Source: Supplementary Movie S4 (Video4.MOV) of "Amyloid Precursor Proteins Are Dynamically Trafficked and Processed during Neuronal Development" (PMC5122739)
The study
The authors follow where human APP695 and its fly counterpart APPL, and the pieces cut from them by secretases, are located in moth (Manduca) and Drosophila neurons, using antibodies and fluorescently tagged proteins.

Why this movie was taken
It is live imaging in brain tissue, to complement cultured neurons. It shows a pair of cholinergic neurons in an adult Drosophila brain, dissected into Ringer's solution and filmed by spinning disc confocal. ChAT-GAL4 drives a double-tagged protein: GFP at the N-terminal (extracellular) end, mRFP at the C-terminal (intracellular) end. Uncut protein carries both tags; after cleavage, N-terminal pieces carry only GFP and C-terminal pieces only mRFP. Left panel: GFP, grey. Middle: mRFP, grey. Right: merge, GFP green, mRFP red, overlap yellow. The movie caption says the protein is APP695, but the matching figure legend says APPL. Methods give one two-colour image every 2 s; no clock or scale bar is visible in the frames.

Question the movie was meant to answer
In neurons within the brain, how are the two ends of the protein distributed in cell bodies and processes, and does either signal change position over time?

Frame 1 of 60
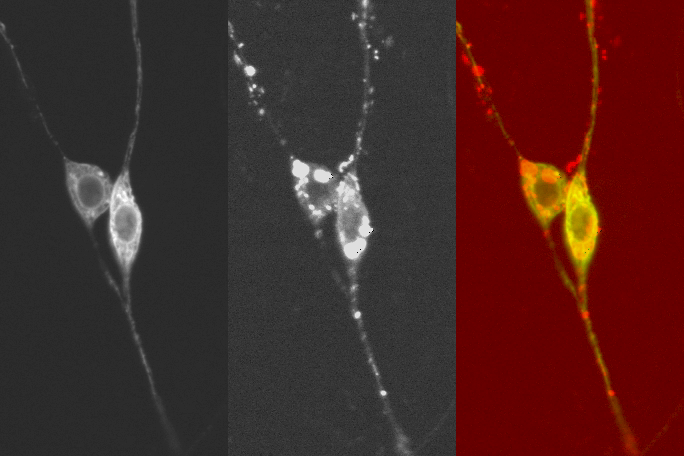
Two neighbouring cholinergic neurons in the adult fly brain are making a transmembrane protein, APPL or APP695 (the caption and legend disagree), tagged at both ends. Such proteins are normally made in the ER, pass through the Golgi and travel in vesicles along neurites. Secretases can cut them along the way, separating the GFP-bearing ectodomain from the mRFP-bearing cytoplasmic end. The movie asks whether the two ends stay together and whether either moves.

Already the two ends are distributed differently. GFP fills the cytoplasm around each darker nucleus in a mesh, probably ER and Golgi, and runs rather evenly along the processes leaving both poles of each soma; the processes at one pole converge into a shared tract. mRFP instead gathers in large, saturated bodies in the somata and in discrete puncta along the neurites, several with little matching GFP. Where the tags overlap, in much of the somatic cytoplasm and neurite shafts, the protein may be intact, or separate fragments may lie too close to resolve.

The mRFP-rich bodies fit C-terminal fragments collecting in endosomes or lysosomes, but acidic compartments also quench GFP while mRFP persists, so cleavage is not proven. A few mRFP spots lie beside the neurites, perhaps in out-of-focus branches or neighbouring cells. One frame cannot show which puncta travel.

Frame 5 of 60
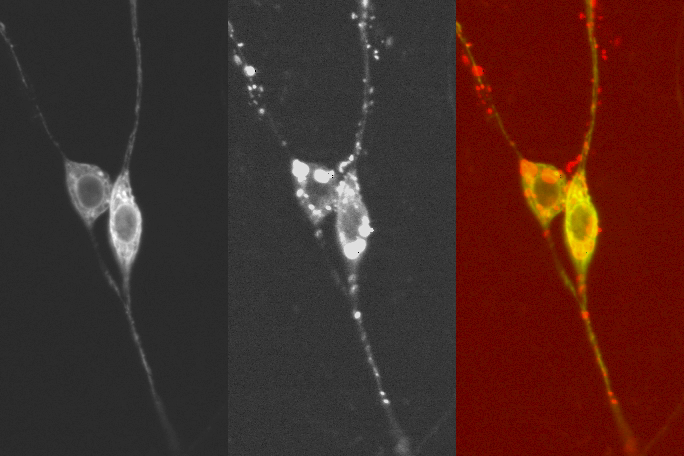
Cargo carrying the tagged protein moves in both neurons while most mRFP-rich organelles stay parked. These are consecutive images, about 2 s apart at the stated rate, since the file repeats each one. In the shared tract, the bright punctum farthest from the somata is now a pair: a dimmer spot remains at its old place and a brighter one sits about 9% of a soma length farther out. Two overlapping organelles have probably separated, the brighter stepping outward, and microtubule motors are the likely driver. Where the process leaves the brighter soma, a dim, broad mRFP spot has moved about 6% of a soma length outward and sharpened. In the same neuron's opposite process, a punctum steps about 5% of a soma length toward the soma, so transport may run both ways.

In the dimmer neuron, a chain of small mRFP bodies along one edge regroups into a compact body, and a spot with both tags leaves the base of the opposite process. This interval changes more than a pure 2 s gap might suggest, so a longer gap or small focus shift is possible.

GFP keeps its somatic mesh, but a GFP-bright spot with a faint mRFP shoulder edges toward the brightest tract punctum. The outer mRFP pair has no clear GFP partner, from lost ectodomain or quenching.

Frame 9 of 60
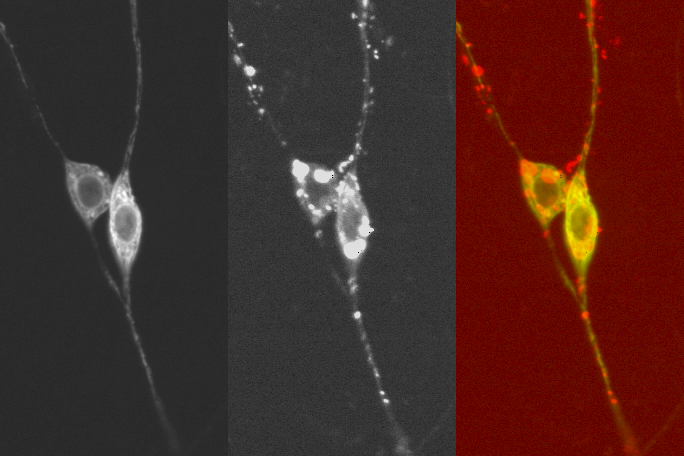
Over the next 2 s or so, most of the mRFP-labelled organelles stay parked, and the clearest mRFP rearrangement is small. Where the process leaves the brighter soma toward the shared tract, two neighbouring mRFP puncta draw closer: the nearer one advances about 4% of a soma length away from the soma, while the outer one holds position. It had also moved outward in the previous interval, so this is probably the same vesicle continuing a motor-driven approach, although a change in its shape or focus could contribute.

GFP-labelled cargo moves too. Along the tract, between the brightest mRFP punctum and the outer pair, a small GFP-bright packet shifts about 6% of a soma length outward, passing mRFP puncta that do not move with it. It probably carries protein or ectodomain fragments in a separate vesicle. The GFP spot beside the brightest tract punctum also closes in by about 2% of a soma length.

The outer pair keeps its spacing, so its earlier rearrangement was not the start of a sustained run. The large somatic bodies and most puncta in the opposite processes hold position, consistent with storage or degradative compartments. The mRFP punctum that moved near the soma still has no distinct GFP partner, so whether it carries cleaved fragments stays open.

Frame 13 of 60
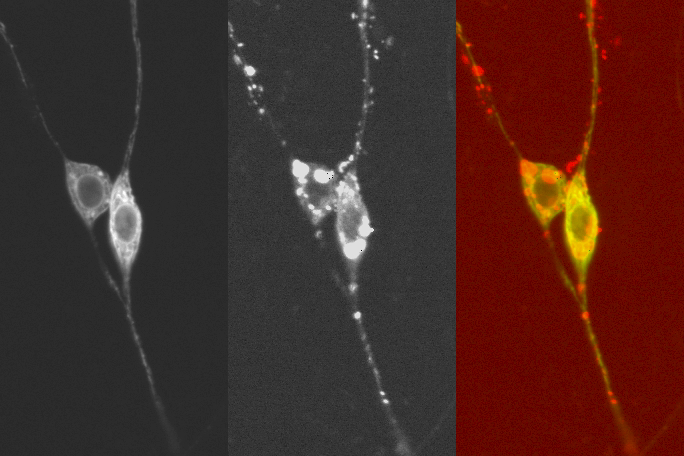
The brighter neuron continues its local rearrangement of mRFP-labelled cargo where its process leaves the soma. Over about 2 s the two neighbouring puncta that were drawing together become one compact spot at the outer one's position, so the nearer compartment probably closed the remaining gap, about 7% of a soma length, moving away from the soma. With the two preceding steps, this makes three outward moves in a row and favours transport over a focus change. Their combined mRFP signal falls only about 4%, much less than losing one punctum should cause, so both probably remain, docked, fused or overlapping below resolution.

Farther along the tract, a small punctum just somaward of the outermost pair has faded and may have slipped slightly toward the soma. That pair, the brightest process punctum and the large somatic bodies stay parked, so most mRFP-rich compartments are not making long runs.

GFP also moves in the tract: the GFP-bright packet advances about another 3% of a soma length outward, and the GFP spot beside the brightest mRFP punctum settles against it. Dual-tagged cargo may have reached that parked organelle. The merger near the soma has no GFP counterpart, which fits separated C-terminal fragments or quenched GFP equally well.

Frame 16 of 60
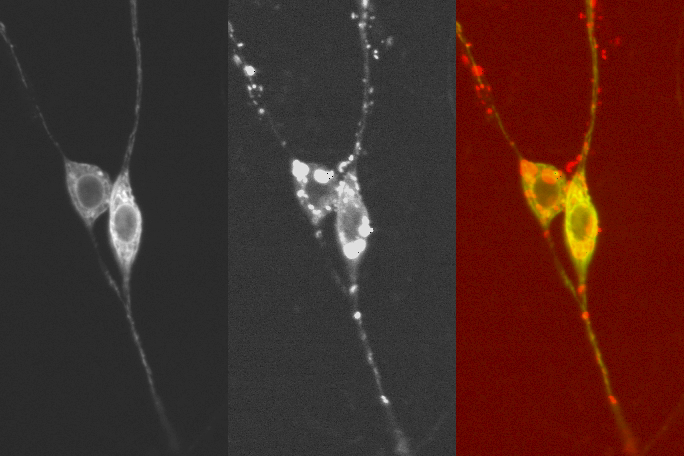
The mRFP-labelled cargo makes another short, local move, now in the outermost pair of the shared tract. Over about 2 s the somaward member advances about 4% of a soma length toward its partner, so the two nearly touch. The partner and the brightest tract punctum hold position, which argues against tissue drift. A motor probably carried the vesicle briefly before it met a stationary organelle. Contact or fusion is possible, but two separate peaks remain just resolvable.

Near the soma, the compact spot formed earlier has become brighter and elongated while its total mRFP signal hardly changes. This weakens the idea of complete fusion and suits two overlapping compartments or one tubular endosome, although focus could change its outline. Between these sites, a faint punctum leaves its place and signal appears about 8% of a soma length outward, beside the next punctum, probably another outward step.

The GFP-bright packet in the tract moves on by about 5% of a soma length, its third outward step in a row, without a clear mRFP partner. N-terminal label is therefore transported too. The large somatic bodies stay put, and GFP shows no matching closure of the mRFP pair, leaving cleavage and GFP quenching unresolved there.

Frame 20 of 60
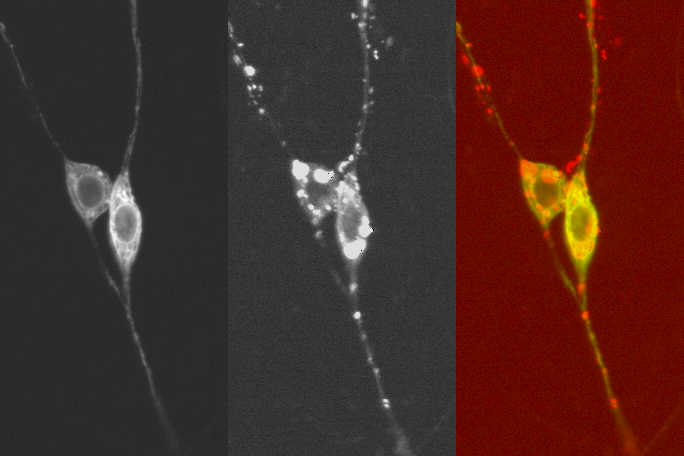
One of the outermost mRFP-labelled organelles in the shared tract has probably overtaken its parked neighbour. After about 2 s, one peak occupies exactly the site where the stationary member sat, and another lies about 5% of a soma length beyond it. The simplest reading is that the somaward vesicle kept moving, about 9% of a soma length in this interval, and passed the parked organelle without fusing. The alternative, the front one stepping off as the other stopped precisely in its place, cannot be excluded. Passing suits separate microtubule tracks, or processes of the two neurons lying side by side in the tract. The step is about twice the previous one, so the vesicle may be entering a faster run. The brightest tract punctum holds position, so tissue drift is unlikely.

Somaward of this pair, a compact mRFP punctum now stands out where the signal was a dim streak. Cargo may have gathered there, or come into focus. Close to the brighter soma, the elongated spot has dimmed and become more compact, with its total signal unchanged, so no vesicle visibly left.

The large somatic bodies stay put. The GFP packet followed earlier is no longer distinct, and GFP shows no distinct spot advancing with the mRFP vesicle, so lost ectodomain and quenched GFP remain equally possible for it.

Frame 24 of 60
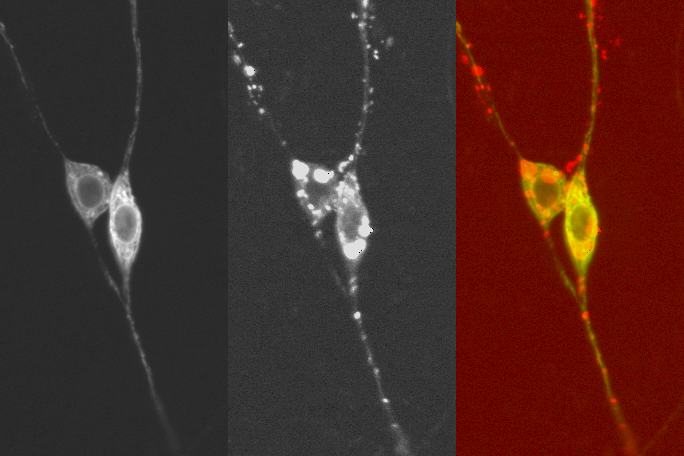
The mRFP-labelled vesicle that passed the parked organelle in the shared tract now runs ahead, the best sign so far of longer-range cargo transport. Within about 2 s its position empties and a dimmer mRFP punctum appears just over a fifth of a soma length farther out, while the parked organelle keeps its place. Successive steps of roughly 4%, 9% and 22% of a soma length make an accelerating outward run likely. If the soma is about 10 micrometres long, a guess because there is no scale bar, this last step is near 1 micrometre per second, in the range of motor-driven fast transport. Its lower brightness could reflect focus, as the tract blurs there, or a different vesicle may have arrived. The separation argues against tethering or fusion.

Close to the brighter soma, a second mRFP spot now lies just somaward of the compact one. The compact spot loses about as much signal as the new spot gains, so the overlapping compartments have probably come apart, one stepping back toward the soma by about 7% of a soma length. A new arrival from the soma is less likely.

The brightest tract punctum and large somatic bodies remain parked. GFP shows no distinct spot at the new outer site, so the runner appears mRFP-rich, whether from lost ectodomain or quenched GFP.

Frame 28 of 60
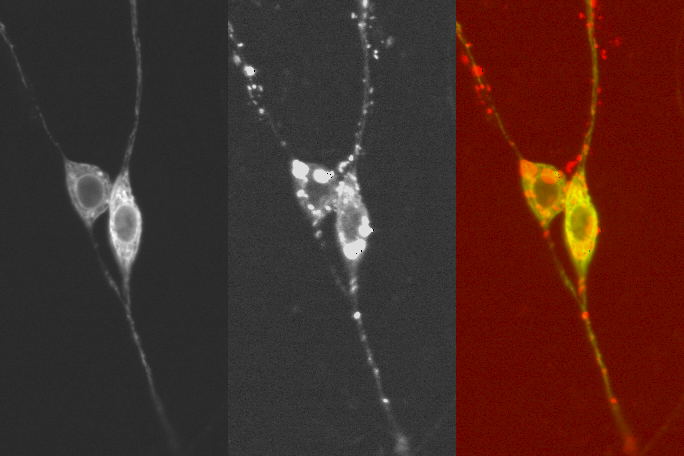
Both tags now move together in the brighter neuron's opposite process, which shows that some travelling cargo still carries the two ends of the protein. Over about 2 s an mRFP punctum shifts about 4–5% of a soma length toward the cell body and a GFP-bright spot shifts with it, while neighbouring puncta keep their places. Uncut protein in one carrier explains this most simply, although cleaved N- and C-terminal pieces could share a vesicle. It is probably a motor-driven inward step, so cargo moves toward the soma here and outward in the tract.

The mRFP-rich cargo that ran ahead in the shared tract has left its last position, while the organelle behind it is still parked. The mRFP patch where the tract blurs out of focus gains a brighter peak about 16% of a soma length farther out, so the runner probably continued outward. It could also have left the focal plane or reversed.

At the brighter soma's tract end, the two spots persist and nearly touch. The large somatic bodies stay put. The runner in the tract again lacks a resolved GFP partner, so cleavage and quenching remain unresolved for that cargo, unlike for the dual-tagged carrier.

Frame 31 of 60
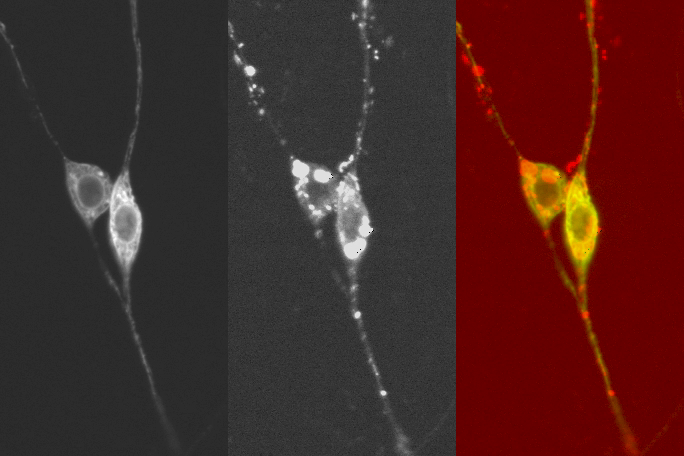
The neurons show no new event here: the recording has restarted. The image matches the opening one throughout, in the single outer punctum of the shared tract, the dim spot leaving the brighter soma, the chain of small mRFP bodies at the edge of the dimmer soma and the GFP mesh. Apparent returns of cargo toward the somata, or of merged bodies to separate ones, are therefore jumps back in time and not dynein-driven reversals or organelle remodelling.

The biological record up to this point is eight separate images, spanning about 14 s at one image every 2 s. That is long enough to catch short steps and one faster run, but too short to tell whether the parked mRFP-rich organelles are permanently docked, to follow a round trip, or to watch fragments being made or degraded.

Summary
Two cholinergic neurons express the double-tagged protein, APPL or APP695. Throughout, GFP marks a perinuclear mesh, probably ER and Golgi, and fairly continuous neurites. mRFP overlaps it in places but also concentrates in large somatic bodies and neurite puncta, probably endosomes or lysosomes.

The record is short: eight distinct images, each held for three or four frames and the set played twice, so about 14 s at one image every 2 s. Most mRFP-rich organelles stayed parked. In the shared tract, an outer pair resolved by frame 5; from frame 13 its somaward member moved outward, closed on its parked neighbour by frame 16, had probably passed it by frame 20, and lay just over a fifth of a soma length beyond by frame 24. It probably continued into the blurred end of the tract by frame 28. Near the brighter soma, one punctum approached another, overlapped it from frames 13 to 20 and separated again by frame 24, with the combined signal nearly conserved. GFP moved as well: a small packet stepped outward in the tract between frames 5 and 16, and a spot with both tags moved toward the brighter soma by frame 28. Motor-driven transport fits best.

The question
The movie answers this largely. Distribution is clear from frame 1: GFP is spread through somata and neurites, whereas mRFP is strongest in large somatic bodies and discrete puncta, with overlap between them. Both signals change position. mRFP puncta move outward in the tract (frames 13 to 24 give the best run) and inward in the brighter neuron's opposite process (frames 5 and 28). GFP movement is weaker against its continuous background but measurable, sometimes without a clear mRFP partner and at frame 28 together with one. Some cargo therefore carries both ends, while other cargo looks rich in one. Separate distributions fit cleavage, yet acidic compartments quench GFP and spare RFP [PMC11864615], so the movie does not prove that the mRFP-only cargo is a C-terminal fragment. Inward movement has precedent: APPL vesicles travel retrogradely in adult fly giant fibre axons [PMC6640005].

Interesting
Both somata hold large, stationary mRFP-rich bodies, often near the cell edge. They could be lysosomes storing C-terminal fragments, or aggregates from overexpression. Their presence is certain, their identity is not; in giant fibre axons, tagged APPL did not colocalise with the lysosomal marker LAMP1 [PMC6640005], though somata may differ. Test with lysosomal markers, neutralisation of acidic compartments, lower expression and uncleavable protein.

Neither nucleus shows obvious mRFP enrichment. In cultured human cells, APP intracellular domains can enter nuclei but are degraded by the proteasome [PMC3715505]; here they may be scarce, short-lived or masked by brighter cytoplasm. I am fairly confident about the lack of strong enrichment, but not about absence. Test with a nuclear marker, optical sections, proteasome inhibition and a cleavage-dependent transcriptional reporter.

The processes opposite the shared tract carry many mRFP puncta, and some lie beside the visible shafts. This could mean compartment-specific sorting, unseen branches, or uptake by glia. The pattern is clear; sorting is a moderate possibility and transfer to glia speculative. Test with membrane, axon, dendrite and glial markers in full image stacks.

